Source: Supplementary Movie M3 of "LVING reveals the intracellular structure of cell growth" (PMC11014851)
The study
The authors use quantitative phase imaging, a label-free measure of dry mass, and track small volumes inside living cells to map where mass is gained or lost (LVING). They apply it to the cell cycle, drug treatment and autophagy in cultured human cells.

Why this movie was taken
It belongs to the autophagy experiments. An MCF7 cell is kept in nutrient-free EBSS starvation medium to induce autophagy. Left: LVING growth map over the grey phase image; red is positive, blue negative and pale near zero net mass change (colour bar -5 to 5 x10^-4, unit not printed). Right: fluorescence of the same cell; green should be the GFP-tagged LC3 autophagy marker (also called a lysosome marker in the paper), blue presumably the DAPI stain in the methods; neither is labelled. The protocol also mentions chloroquine; whether this cell received it is unclear. Printed clock 0 to 12 hr; about 13 distinct frames, so probably hourly. Scale bar 10 µm.

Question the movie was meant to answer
How, if at all, do the growth map and the marker signal change during starvation, and where in the cell?

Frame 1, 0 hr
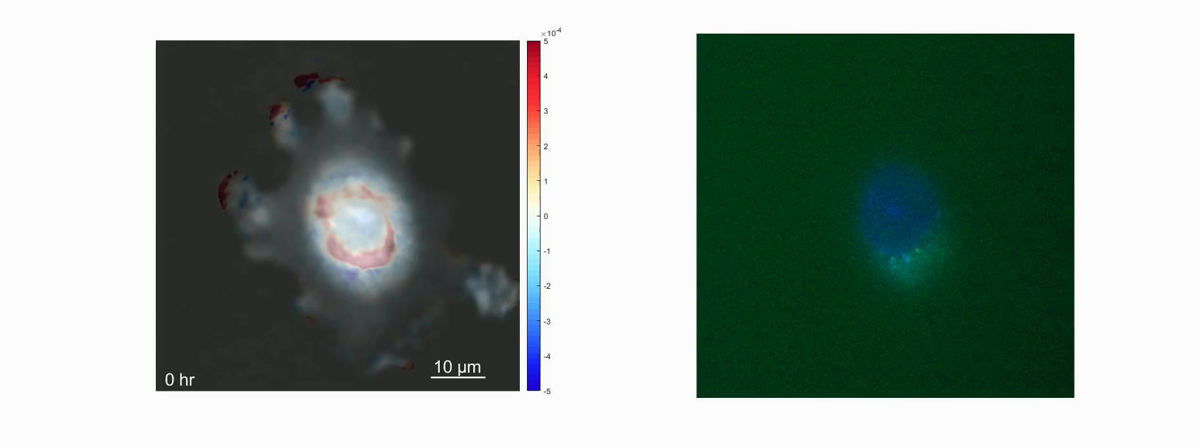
This MCF7 breast cancer cell has been cut off from amino acids, serum and most other nutrients. Cell mass reflects the balance between synthesis plus uptake and degradation plus export. In starved cells generally, falling mTORC1 activity restrains protein synthesis and releases autophagy: lipidated LC3 joins membranes that enclose cytoplasm, and the resulting autophagosomes fuse with lysosomes, which recycle the contents. Because this recycling can move mass without removing it from the cell, the experiment asks where dry mass rises or falls relative to the marker.

At the start, the cell is attached, with a thick central body, a thin surrounding skirt and several denser peripheral protrusions. It is not uniformly losing mass: a ring of net gain lies roughly over the nuclear margin, strongest on the side where the presumed LC3 puncta cluster, while the centre is near balance and small patches of loss lie just outside. Strong gain at the protrusion tips probably reflects material moving into active edges rather than synthesis. The puncta sit in a diffuse haze beside the oval, presumably DAPI-stained nucleus, where lysosomes commonly gather. Some also appear in the nuclear-stain channel, so dye trapping or bleed-through is possible. These few puncta could be basal or early autophagy; they do not by themselves show flux.

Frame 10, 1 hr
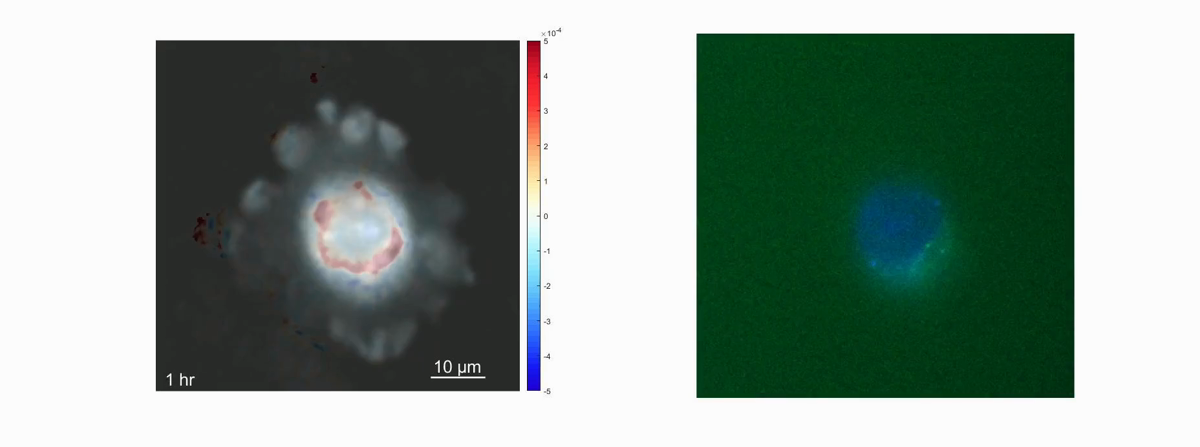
Over the first hour the cell remodels its edge far more than its core. The longer protrusions have given way to rounded lobes closer to the body, and new lobes have appeared on the opposite side. Actin-driven ruffling or blebbing could do this by shifting cytoplasm within minutes to an hour, with no need for synthesis or degradation. The intense gain at the tips has mostly gone, and what remains lies where there is hardly any cell material, so my earlier reading of material moving into active edges is doubtful; tracking error in thin regions is at least as likely.

The perinuclear gain persists, but it breaks up on the far side and strengthens along one flank. The presumed LC3 puncta now extend around that same flank of the nucleus. Organelles repositioning there could explain both changes, though this overlap does not show that autophagosomes are gaining mass. The puncta remain sparse, so strong autophagy induction is not yet evident.

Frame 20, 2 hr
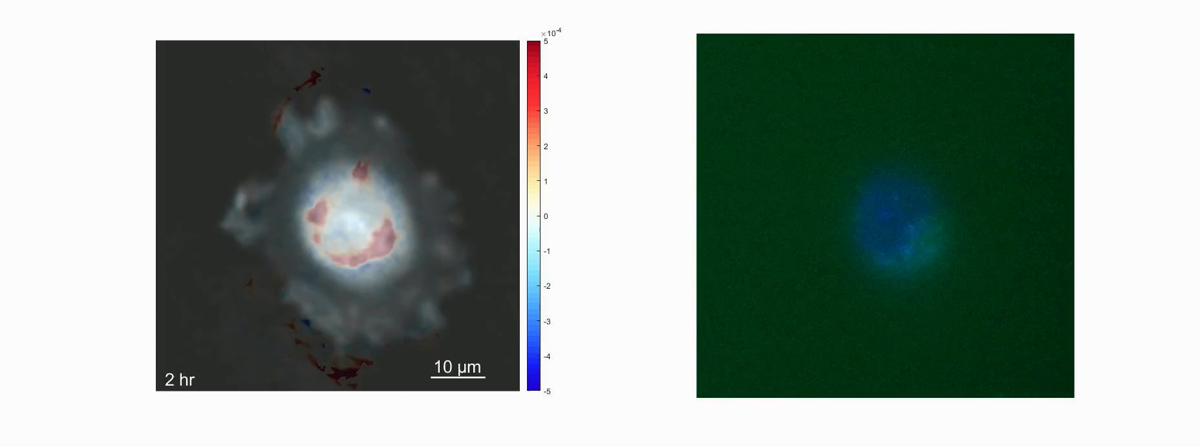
By two hours the starving cell still gains mass near its nucleus, but in fewer, more concentrated places. The ring has broken into separate patches: the flank patch has broadened inward, the far-side patch has lost most of its link to it, and a compact patch sits at one end of the cell body. Faint net loss lies mainly just outside these patches. Gain beside loss fits organelles and cytoplasm being redistributed better than uniform synthesis or breakdown, though the map cannot separate these.

The presumed LC3 signal stays as haze on the flank with the broadest gain, but its puncta are fainter. Because the nuclear outline has blurred too, a focus shift probably explains this, so it is not evidence of autophagosome clearance.

The rounded lobes have largely given way to thin, ragged sheets, so the edge is still active, probably through actin-driven ruffling. Strong gain beyond it again falls where there is little cell, supporting tracking error.

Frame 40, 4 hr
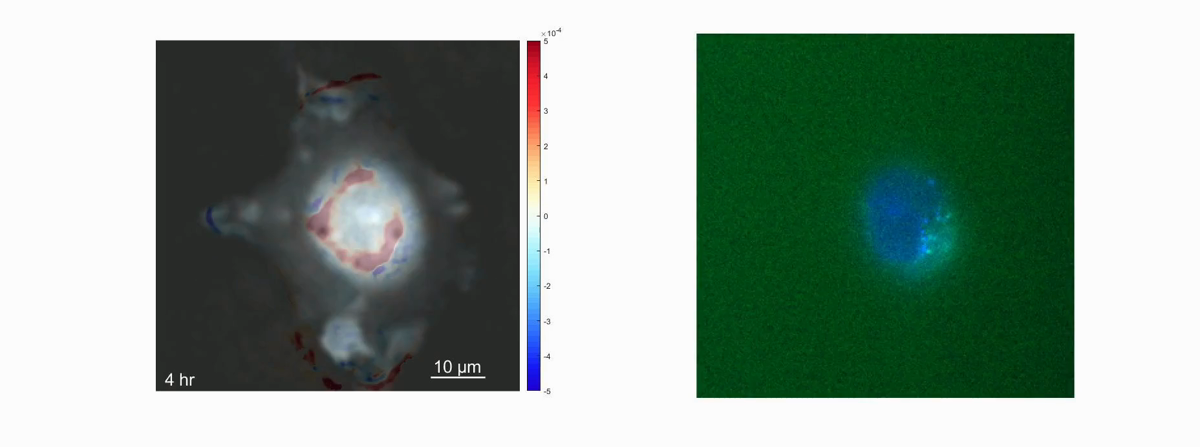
Between two and four hours, the starving cell gathers more distinct presumed LC3 puncta along one nuclear flank, as expected if autophagosomes or autolysosomes are accumulating. They sharpen at three hours, then spread along the nuclear margin. Sharper focus, which supports my reading of the two-hour fading, probably contributes. Background brightness also rises, so intensity is a poor guide. Accumulation could mean faster formation or slower lysosomal clearance, especially if chloroquine is present.

The perinuclear gain patches widen and rejoin into an open ring, so their earlier separation was not a lasting trend. Within the patches on the two opposite flanks, the cell now holds a small spot of low phase signal, too dark to be explained by the growth map laid over it; these may be small mass-poor vacuoles. Net loss becomes clearer just outside the ring by four hours, including beside the puncta, perhaps because cytoplasm and organelles move inward. Gain on the far flank lacks comparable puncta, so LC3-positive compartments alone do not explain it.

The edge gathers into compact lobes, then spreads into tapered protrusions. At one end, gain borders loss just behind the visible edge, so some material may really be moving forward there.

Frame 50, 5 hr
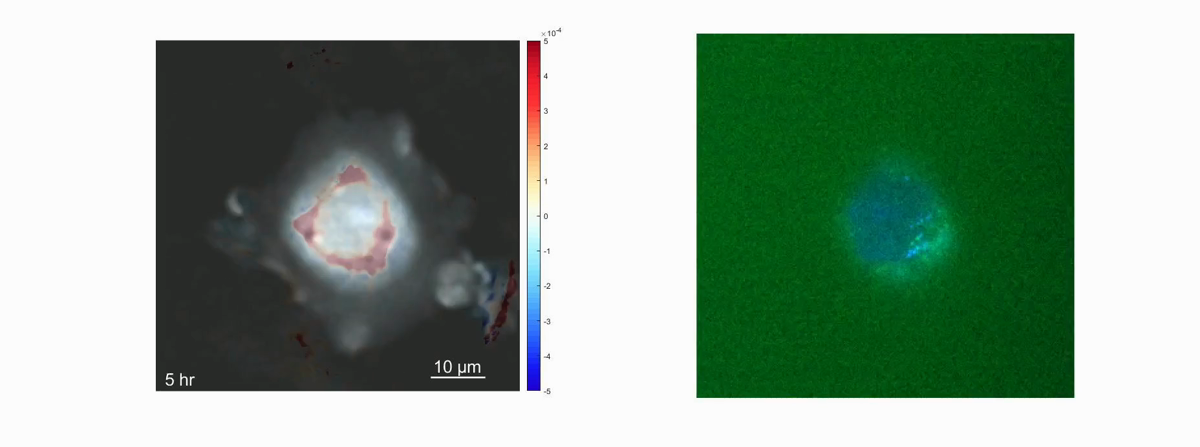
Five hours into starvation, the cell holds more presumed LC3-positive compartments along the same nuclear flank. The puncta are more numerous and extend from the nuclear margin into the surrounding haze. This extends the accumulation I described earlier, as expected if autophagosomes or autolysosomes form faster than they are cleared, though flux remains unresolved. Many still appear in the nuclear-stain channel too, so lysosomal dye trapping could contribute. Faint haze also begins to appear on the far side of the nucleus.

The growth map does not follow this rise. Perinuclear gain stays an open ring of similar extent. The dark spots within it, one beside the puncta and one on the opposite flank, are not peaks of gain: they are now discrete, mass-poor compartments about 2 µm across, probably watery vacuoles. The clearer loss outside the ring has mostly faded, which weakens my suggestion of inward movement at four hours, unless the loss is now too diffuse to show.

The cell has withdrawn its tapered protrusions, leaving a rounded lobe to one side. Gain and loss beyond that lobe suggest edge movement or tracking error rather than growth.

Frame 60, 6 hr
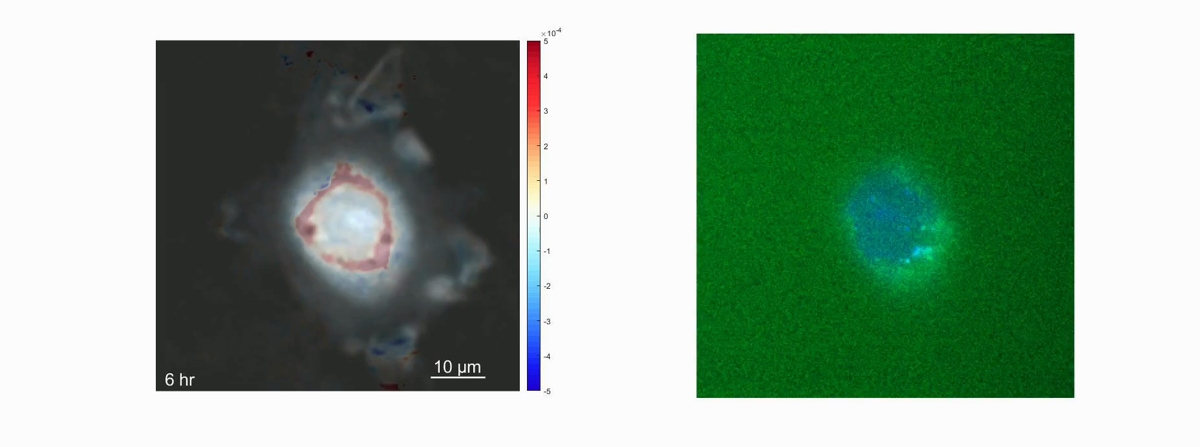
Six hours into starvation, the cell gathers its presumed LC3-positive compartments into a tighter group at the nuclear margin, instead of adding more. The row of separate puncta along the flank gives way to a compact bright cluster and a few scattered spots. In other cells lacking amino acids, lysosomes move to the perinuclear region within five hours (PMC12849086), and dynein can carry autophagosomes to them; clustering or fusion could therefore explain fewer, larger spots. Some compartments may instead have been degraded or left focus, and the brighter, noisier background could hide faint ones. The rise I described at five hours was therefore not steady.

Perinuclear gain closes into an almost continuous ring, while the centre stays pale. It does not concentrate with the clustered puncta. The diffuse part of the marker signal is less one-sided, however: it is brightest beside the cluster but also traces parts of the far nuclear margin, so only the puncta are clearly separate from the growth pattern. The two vacuoles remain on opposite flanks within the ring, still about 2 µm across.

The cell extends new irregular lobes and thin sheets on several sides, so its edge remains active despite starvation. Patches of loss in these lobes probably reflect moving material or tracking error more than degradation.

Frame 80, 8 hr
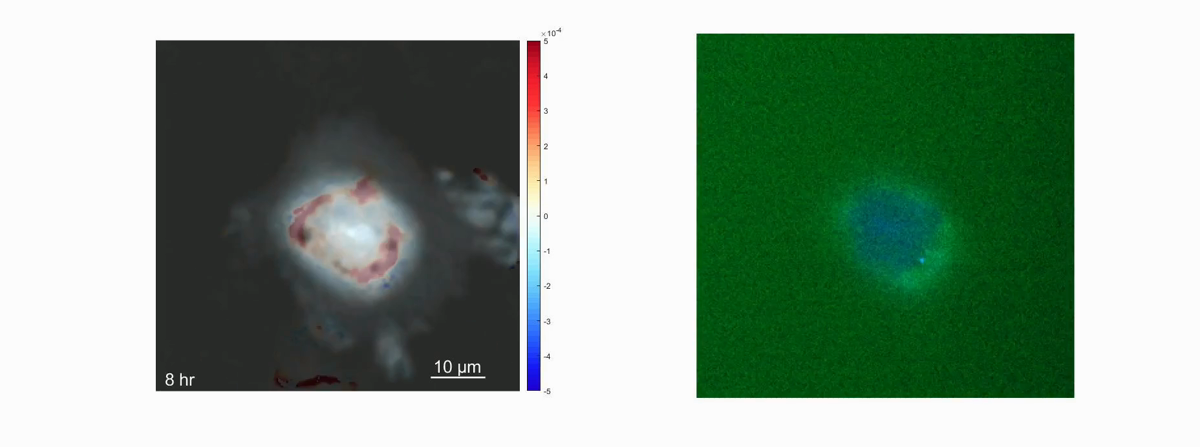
The starving cell no longer shows a persistent cluster of presumed LC3-positive compartments. At seven hours they are separate spots, mostly along the same nuclear flank with a few elsewhere on the nuclear rim; by eight hours only one bright spot remains at the nuclear margin. The renewed scatter weakens my suggestion that fusion produced the six-hour cluster. Lysosomal clearance outpacing formation could explain the later loss, but so could compartments moving out of focus. The nuclear stain also brightens and then dims, so a change in signal or focus probably contributes, and the spots cannot measure flux.

As the spots disperse, the presumed LC3 haze spreads from a crescent into an uneven ring around most of the nucleus, still brightest on the original flank. Marker-bearing cytoplasm or unresolved compartments may have redistributed; diffuse LC3 cannot be read as autophagosomes.

Perinuclear gain persists through the loss of spots, although its ring opens and becomes arcs on opposite flanks by eight hours. It therefore does not depend on visible puncta. The vacuoles on those flanks stay nearly in place, and the far one becomes much darker, as expected if it swells with mass-poor fluid.

The cell continues to withdraw and extend ragged lobes on different sides, showing that its edge remains motile.

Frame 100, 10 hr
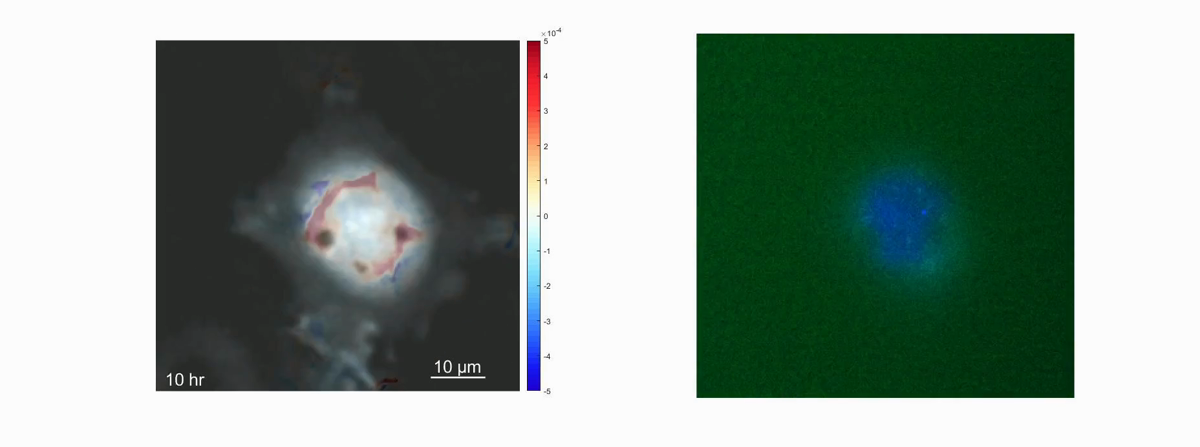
Between eight and ten hours, the starving cell enlarges the vacuoles inside its thick body. The two on opposite flanks of the nuclear region now stand out as round, mass-poor compartments about 2.5–3 µm across, and a smaller one sharpens between them. By ten hours the nuclear stain dips where the far vacuole sits, so this vacuole probably presses into the nucleus. The vacuoles could be swollen lysosomes, since chloroquine accumulates in lysosomes (PMC5354416) and commonly swells them, or macropinosomes, an uptake route that amino acid starvation activates in some cancer cells (PMC10767443). No marker signal identifies them.

Gain persists as two arcs, with the one on the formerly puncta-rich flank thinning by ten hours. Loss appears just outside both, again fitting local redistribution.

Presumed LC3 haze still surrounds most of the nucleus at nine hours, then fades further, leaving its clearest remnant on the original flank. Distinct LC3 puncta are almost absent; the bright spot that persists in the nuclear region appears mainly in the nuclear-stain channel and is weak or missing in the LC3 channel, so it is poor evidence for an autophagosome. Background falls too while the nuclear stain brightens, so this does not establish autophagosome clearance. The edge keeps extending and withdrawing ragged protrusions.

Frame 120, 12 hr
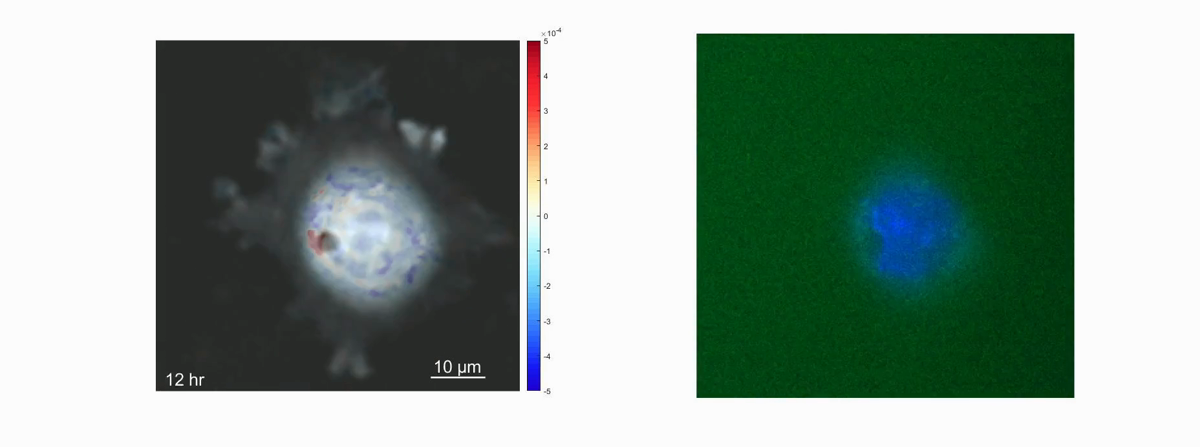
By eleven hours the starving cell no longer shows the broad perinuclear gain that had lasted all along. More than nine-tenths of the gain area is lost in one hour, and loss spreads across most of the thick body, including its centre, with finer patches about as strongly negative as the old arcs were positive. This holds at twelve hours. Late breakdown or export outpacing local accumulation could explain it, but the change is abrupt and the map's texture becomes finer too, so a shorter tracking window at the end of the recording is a serious alternative. The phase signal of the body does not fall in step and the body spreads slightly, so the map does not establish that the whole cell is losing that much mass.

The largest vacuole persists and reaches about 3.5 µm, with gain only along its outer side, perhaps from cytoplasm being displaced as it shifts. The dip in the nuclear stain sharpens into a clear notch at the matching position, strengthening the reading that the vacuole indents the nucleus. The other two vacuoles fade and are gone by twelve hours, through collapse, fusion, exocytosis or movement out of focus.

Two or three faint presumed LC3 puncta appear at eleven hours and largely fade by twelve, without a matching focus of growth or loss. The edge keeps forming lobes, so the cell remains active.

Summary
Starved cells generally lower mTORC1 activity, restrain synthesis and recycle cytoplasm through LC3-marked autophagosomes that fuse with lysosomes. Recycling can redistribute dry mass without removing it from the cell. In this MCF7 cell, net gain began as a ring near the nuclear margin (0 hr), broke into patches (2 hr), rejoined (4–6 hr) and became opposing arcs (8–10 hr), while the centre stayed near balance or slightly negative. Loss often lay just outside, so inward redistribution of organelles and cytoplasm is plausible. At 11–12 hr loss replaced the gain across most of the body.

Presumed LC3 puncta were sparse at first, accumulated along one nuclear flank at 3–5 hr, clustered at 6 hr and had dwindled to one bright spot by 8 hr; a few faint ones reappeared at 11 hr. The diffuse signal spread from a crescent to an uneven ring at 7–9 hr, then faded. Small mass-poor vacuoles were visible on both flanks from 3–5 hr and enlarged; one reached about 3.5 µm by 12 hr. The cell kept reshaping its edge throughout, with no visible sign of death.

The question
The movie answers this partly. Both signals change, but growth does not follow the puncta. Presumed LC3 puncta peak around 5 hr on one nuclear flank and mostly disappear by 8 hr, whereas perinuclear gain persists on both flanks at 5 and 8 hr. The diffuse marker is less separate: by 8 hr it overlaps much of the gain-bearing zone, although gain was on the far flank from the start. Gain gives way to widespread loss between 10 and 11 hr, when puncta are few. The 5, 8 and 12 hr frames show this best. The rise in puncta is consistent with induced autophagy, but formation, clearance, focus and changing background cannot be separated. The late loss may be real breakdown or an end-of-recording tracking effect: the phase signal of the body does not fall with it, though another recording from this study keeps its gain to the last frame. One cell, without a fed control and with unclear chloroquine use, cannot link autophagy to mass loss.

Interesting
First, a vacuole that enlarges from about 2 µm at 5 hr to about 3.5 µm at 12 hr matches a dip in the nuclear stain at 10 hr and a sharp notch at 11–12 hr. A swollen lysosome or macropinosome may be deforming the nucleus. I am fairly confident of the match, but not of the vacuole's identity. LAMP1 labelling, dextran uptake and confocal stacks, with and without chloroquine, would test this.

Second, the presumed LC3 puncta favour one nuclear flank through 8 hr, even while the haze spreads around the nucleus. They may gather near the centrosome through dynein transport. The bias is clear, despite a few spots elsewhere on the rim at 7 hr, but its cause is a guess. Centrosome labelling and dynein inhibition would test it; a tandem mCherry-GFP-LC3 reporter would also separate accumulation from clearance.

Third, the cell keeps extending and withdrawing lobes through 12 hr without nutrients. It may be spending recycled resources on motility, perhaps for nutrient scavenging. Persistent activity is clear; its fuel and purpose are speculative. Actin imaging, comparison with fed cells, and autophagy inhibition with ATP measurement would test this.

